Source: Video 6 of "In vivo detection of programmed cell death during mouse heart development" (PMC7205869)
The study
The authors make transgenic mouse embryonic stem cells and a mouse line carrying a fluorescent reporter of programmed cell death, and use it to examine cell death in embryos, mainly in the developing heart.

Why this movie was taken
It tests live imaging of the reporter in the heart. An E9 transgenic embryo was dissected, held in agarose and kept at 37 °C and 5% CO2 on an inverted confocal microscope (10× objective). All cells can express secreted human Annexin V fused to YFP (sA5-YFP, green), which binds phosphatidylserine exposed on the surface of dying cells; unbound reporter gives weak background. Grey, where present, is probably transmitted light. The legend calls this a close-up of the outflow tract region marked by a green box; whether the box and cross drawn in these frames are that mark or pick out a smaller spot is unsure. Single panel, apparently a projection of a z-stack; one frame every 10 min for 20 h, clock printed on top. Scale bar 50 µm.

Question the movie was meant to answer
Where and when does the reporter signal change in this region of the heart, and what happens to individual labelled objects over time?

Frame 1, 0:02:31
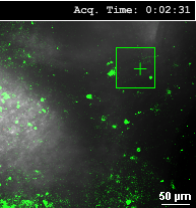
The outflow tract is the arterial end of the E9 heart tube, where myocardium surrounds endocardium with extracellular matrix between them, and where the tube is still lengthening as progenitor cells join it. Living cells here keep phosphatidylserine on the inner leaflet of the plasma membrane using flippases. In apoptosis, caspases inactivate flippases and activate scramblases, so the lipid reaches the outer surface and marks the cell for engulfment. Cells of this embryo secrete sA5-YFP into the surrounding fluid, where it waits to bind that exposed lipid in the presence of calcium. A focal signal therefore reports an exposed membrane, and the movie asks when such sites appear and how long they last.

Some cells have probably already exposed phosphatidylserine, because discrete bright objects are scattered through the region against a weak background. Single objects about 10 µm across fit whole dying cells; the cluster just outside the box, about 15 µm across, is more likely several fragments or more than one corpse, and those of a few micrometres fit apoptotic bodies. Labelling is densest along the lower edge, where the wider view of the same heart shows it continuing into a heavily labelled chamber, probably ventricle. The boxed area holds one distinct small spot and a very faint patch. One time point cannot separate developmental death from dissection damage, since ruptured cells also bind Annexin V, and the projection hides which tissue layer holds each object.

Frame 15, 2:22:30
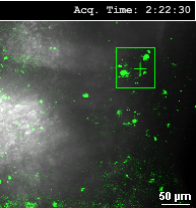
At least one more cell in the boxed area has exposed phosphatidylserine, so death or membrane damage is continuing during culture. A faint, diffuse patch in the box becomes a bright ring about 12 µm across between 0:22 and 0:52. sA5-YFP on the rim of one rounded dying cell would look like this, and so would a ring of apoptotic bodies. The ring fills in by 2:22 with a small satellite beside it, perhaps as the corpse condenses or permeabilises.

The large cluster that began just outside the box moves about 20 µm into it, broadening and gaining small fragments, which fits a corpse breaking up. The box's original small spot travels the opposite way, so whole-embryo drift cannot explain both. A rounded body 8–10 µm wide below the box behaves differently again: it moves about 25 µm toward the debris there by 0:22, then some 85 µm away by 1:42, with jumps of up to 30 µm in 10 min while its neighbours barely move, and is gone by 1:52. A motile phagocyte carrying debris, or a loose corpse carried in fluid, could do this.

Away from the box the balance is loss. Labelling along the lower edge falls by about half, mostly after 1:42, and the wider view of the heart loses a similar share. Simple sideways exit from this field is therefore unlikely to be the whole cause; clearance of early, perhaps dissection-related debris or a change in depth would fit.

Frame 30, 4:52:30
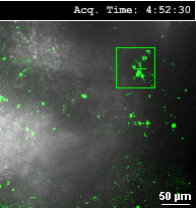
The dying cell that lit up early in the boxed area is now being dismantled. Its compact body loosens from about 3:42, with a darker centre, and by 4:52 smaller, dimmer pieces hold about half of its peak label. Neighbouring cells have probably engulfed part of it, since YFP fades in acidifying phagosomes; macrophages are a less likely agent, because in mouse embryos the first macrophage precursors arrive only around E9.0 and mainly in the brain (PMC5758709). Fragments leaving the imaged depth would look similar. Its signal has lasted over four hours.

The large cluster stays bright while travelling another 25 µm or so to the middle of the box. A group of fragments below the box moves a similar distance the same way, whereas a bright object in the cleft beside the bright tissue mass barely shifts. This shared motion favours debris riding on a sliding or reshaping tissue layer over separate phagocytes carrying it.

Beyond that group, a compact object about 8–10 µm wide appears between 3:22 and 3:32 and persists. It is filled and at full brightness within one 10 min step, whereas the boxed cell took about half an hour to form its ring, so a labelled corpse moving into place or into the imaged depth is at least as likely as a cell dying there.

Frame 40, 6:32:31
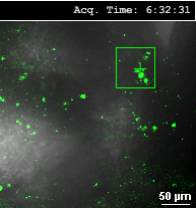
Clearance is slow and uneven here. The cell that lit up early in the box is reduced to two small, dimmer pieces that still carry about a third of its peak label after about six hours. By contrast, the large cluster is still bright: its fine surrounding fragments thin out, leaving a rounded body and a satellite about 14 µm away. Small apoptotic bodies may be engulfed first while bulkier remains wait, though fragments could also regroup or leave the imaged depth.

The cluster has slowed to about 5 µm over this interval, whereas the debris group below it moves 10–15 µm. One layer carrying both would have to deform unevenly. That group closes on the compact object that appeared earlier, which stays still and bright, so the object probably lies in different tissue or depth. Transmitted light dims over most of the field, but texture also sharpens beside the moving debris, which general dimming cannot produce; that fits tissue reshaping or a focus change.

At the edge of the smaller textured tissue mass, a labelled body stretches and breaks into short pieces by 6:32, probably a fragmenting corpse. No new large dying cell is evident in the box.

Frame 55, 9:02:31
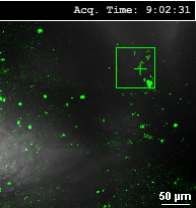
The outflow tract region neither gains nor clears much label over this interval: the total labelled area stays nearly level while individual remains move, break up or fade. The large cluster keeps its bright sA5-YFP label throughout and travels about 20 µm toward the debris group below the box, which moves roughly 15–25 µm the same way. This renewed shared motion strengthens the case for a deforming tissue layer. The faint remnants of the early dying cell, only tens of micrometres away, hardly move, so they probably lie in another layer or depth.

Clearance continues piecemeal. The cluster's satellite dims and disperses near the box edge by about 8:12, while the main body stays irregular but compact. The short fragments at the edge of the smaller textured tissue mass vanish by then too. Engulfment could explain both losses, but that tissue loses its fine texture beyond the general dimming of transmitted light, while the larger bright mass keeps its own, so tissue leaving focus is equally possible there.

A bright object about 9 µm wide enters from outside the field by 7:02 already labelled, so it is not evidence of new death. The stationary compact objects persist, suggesting that they are inaccessible to phagocytes or slow to be degraded.

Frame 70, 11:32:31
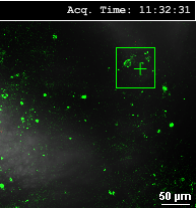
A second cell in the boxed area has probably exposed phosphatidylserine, because a ring about 13 µm across, outlined by sA5-YFP, appears between 11:02 and 11:32 where there was only faint speckle. This repeats the early ring, with reporter on the rim of a dying cell or on apoptotic bodies around it. A labelled cell rising into the imaged depth would look similar, and prolonged culture could have caused the death. Fragments of the first cell linger nearby, so some debris lasts about 11 hours.

The large cluster leaves the box at about 10 µm per hour, shedding fragments and becoming smaller but still bright. A debris clump below gathers into a compact body while moving about 30 µm, as other clumps there disperse. The corpse that entered from outside travels similarly and breaks into a hollow group. Yet two bright bodies beside the larger bright tissue mass barely shift, and the formerly still object drifts about 7 µm the opposite way, supporting layers that move differently.

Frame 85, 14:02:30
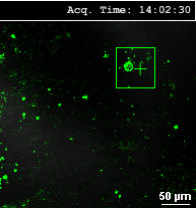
The second dying cell in the box keeps accumulating sA5-YFP, so its exposed membrane is increasing rather than being cleared. Its ring brightens steadily, mostly by 13:12, and widens from about 13 to 17 µm, with internal spots and a knobbly rim. An intact apoptotic cell normally shrinks, so blebs and apoptotic bodies probably enlarge the outline, or the cell is swelling as it turns necrotic. Rising toward focus could also brighten it.

The long-lived large cluster loses its compact label: it stretches around 12:22, dims by 12:42 and leaves only faint pieces from 13:12. Delayed engulfment would fit, but so would departure from the imaged depth. Beyond the opposite side of the box, a small labelled group appears by 12:42 and persists, possibly another death.

Beside the larger bright tissue mass, corpses shift 5–15 µm in different directions, and more labelled bodies collect toward the field's far margin there, so reshaping or movement into view probably accounts for some gains. Transmitted light is now dimming everywhere in the field and in the wider view of the heart, so its loss here does not by itself show that this tissue left focus. One bright body still barely moves.

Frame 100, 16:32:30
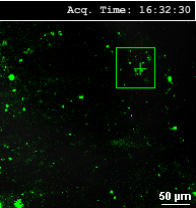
The second dying cell in the box is now breaking up, about five hours after it became labelled, much like the first. Its sA5-YFP ring stays intact until about 15:22, then loosens, and by 16:32 only dim pieces remain about 20 µm from its earlier position. Engulfment and acidification of the reporter probably contribute, but fragments could also be leaving the imaged depth. Small debris where the first cell died still persists.

Far from the box, beside the formerly bright tissue, another cell is probably dying. A faint spot there at 14:22 strengthens by 14:52, expands into a bright lobed mass by 15:22, and rounds into a uniformly bright body about 11 µm wide by 16:02. Growth in place favours increasing lipid exposure over debris moving in. The filled centre suggests reporter entering a permeabilised cell, though projection or saturation could hide a rim.

The large cluster may not have been digested after all. At its last position, the faint remaining fragments brighten from about 15:12 and gather into a bright compact body by 16:32, drifting less than 20 µm. Remains returning to the imaged depth would explain both the earlier fading and this recovery, though a new death in the same place could look alike. A large mass at the lower edge by 16:32 is not a new death: the wider view shows it already labelled just outside this field by 14:42.

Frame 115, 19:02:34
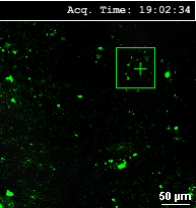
A group of cells, or one cell shedding many fragments, has probably exposed phosphatidylserine in tissue beyond the box. sA5-YFP first marks a faint granular patch there between 17:02 and 17:22, in an area that was nearly blank. It brightens by 17:42 and spans about 45 µm by 18:12, too broad for one intact corpse. Brightening in place fits spreading lipid exposure, but deeper debris rising into the imaged volume could look similar. By 19:02 the smaller pieces have thinned around a dense mass about 15 µm wide, perhaps through early engulfment of the small bodies.

The second dying cell in the box is mostly cleared or dispersed by 17:22, about six hours after labelling, leaving small specks. Beside the formerly bright tissue, the round body turns granular and then hollow by about 18:02, which fits a corpse breaking up. Its lobed outline is partly a meeting of two objects: a separate labelled body, more than 20 µm away at 16:32, closes in and touches it by about 17:52. The compact body beside the box rounds up and stays bright, while the lower-edge mass moves roughly 25 µm and shrinks. Another long-lived corpse barely shifts, so motion remains local.

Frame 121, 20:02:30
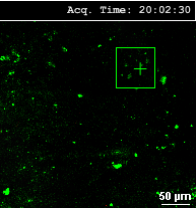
Corpse breakdown continues to the end, and new labelled sites may still be forming. Beside the formerly bright tissue, the two touching bodies come apart again by 19:22. The smaller one moves on in the direction it was already travelling and leaves the field by 20:02, so it is probably the separate body passing by rather than a piece split from the corpse. The corpse itself shrinks and dims in place, which fits breakdown and engulfment, or drift out of depth. Nearby, sA5-YFP speckle resolves into a small ring and an arc by 19:52, and a separate faint patch emerges and strengthens by 20:02. These could be new dying cells or fragments regrouping, and the movie ends too soon to tell.

The group beyond the box keeps its dense mass but loses most surrounding fragments by 20:02, consistent with faster removal of small bodies. The compact body beside the box moves about 12 µm and elongates without losing brightness, while one long-lived corpse barely shifts.

The box holds only small debris. Its two ring-forming cells lost most of their label within about six hours, whereas other remains persisted longer. Whether those deaths were developmental or culture-induced remains open.

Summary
Cells of this embryo secrete sA5-YFP, which binds phosphatidylserine when a dying cell exposes it, or when a ruptured membrane gives access to the inner leaflet. A focal signal therefore begins with exposure and fades as remains are engulfed, degraded or carried out of depth.

Labelled corpses and fragments were present at 0:02, and dense labelling at the lower edge fell by about half by 2:32. In the box, one probable dying cell became a bright ring between 0:22 and 0:52, loosened from about 3:42 and kept about a third of its peak label at 6:32. A second ring appeared between 11:02 and 11:32, brightened until about 13:12, broke up after 15:22 and was mostly cleared or dispersed by 17:22. A large cluster crossed the box and lost its compact label around 12:22–13:12, but fragments in the same place brightened again from about 15:12 into a compact body. Later, a cell beside the formerly bright tissue lit up from 14:22, turned granular and faded, and a broad group appeared beyond the box from 17:02. Other corpses stayed bright for many hours. Objects moved differently, suggesting that tissue layers deform or slide.

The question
The movie answers this partly. In the wider view of the same heart, labelled area fell to about a third within six hours, then partly recovered, reaching about half its starting value by 19 h; within this region the later gains are scattered and asynchronous, not one wave. The box gains rings at 0:22–0:52 and 11:02–11:32; 4:52 and 16:32 show each breaking up, and 20:02 shows only small debris. Outside it, gains begin beside the formerly bright tissue at 14:22 and beyond the box at 17:02. Individual objects brighten, fragment, move, fade, persist or fade and return; the two ring-forming cells lost most label within about six hours. The movie cannot establish cell type, separate engulfment from loss of depth, or distinguish developmental from culture-induced death. Transmitted light dims almost to nothing over the whole field, so it shows tissue position poorly late on; one tissue mass loses texture beyond this between about 6 and 9 h, which does suggest a local focus or position change. Appearances and losses are therefore not clean rates.

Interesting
Some remains escape clearance. One compact body beside the bright tissue shifts only about 15 µm and seems to last all 20 hours, and another persists from 3:32 to the end, while the ring-forming cells lose most label within about six. They may lie beyond phagocytes' reach, or be stable reporter aggregates. Persistence is fairly certain, the cause is not. Phagocyte and lysosome markers, with a non-binding Annexin V mutant, would test this.

The two boxed cells follow a similar sequence: rim labelling, then breakup within hours. This may reflect exposure before membrane permeabilisation, followed by fragmentation. Confidence is moderate for the sequence but low for mechanism, with only two cells. Caspase and membrane-permeability reporters, imaged at shorter intervals, would test it.

Neighbouring debris moves tens of micrometres while other bodies barely shift. Corpses may be passive tracers of layers sliding during outflow tract morphogenesis, though culture distortion is possible. One body in the first two hours moved far faster, up to 30 µm in 10 min with a reversal, more like a phagocyte or a loose corpse in fluid. Differential motion is clear; its cause is uncertain. Labelled myocardial, endocardial and phagocyte membranes, tracked in three dimensions, would distinguish these.

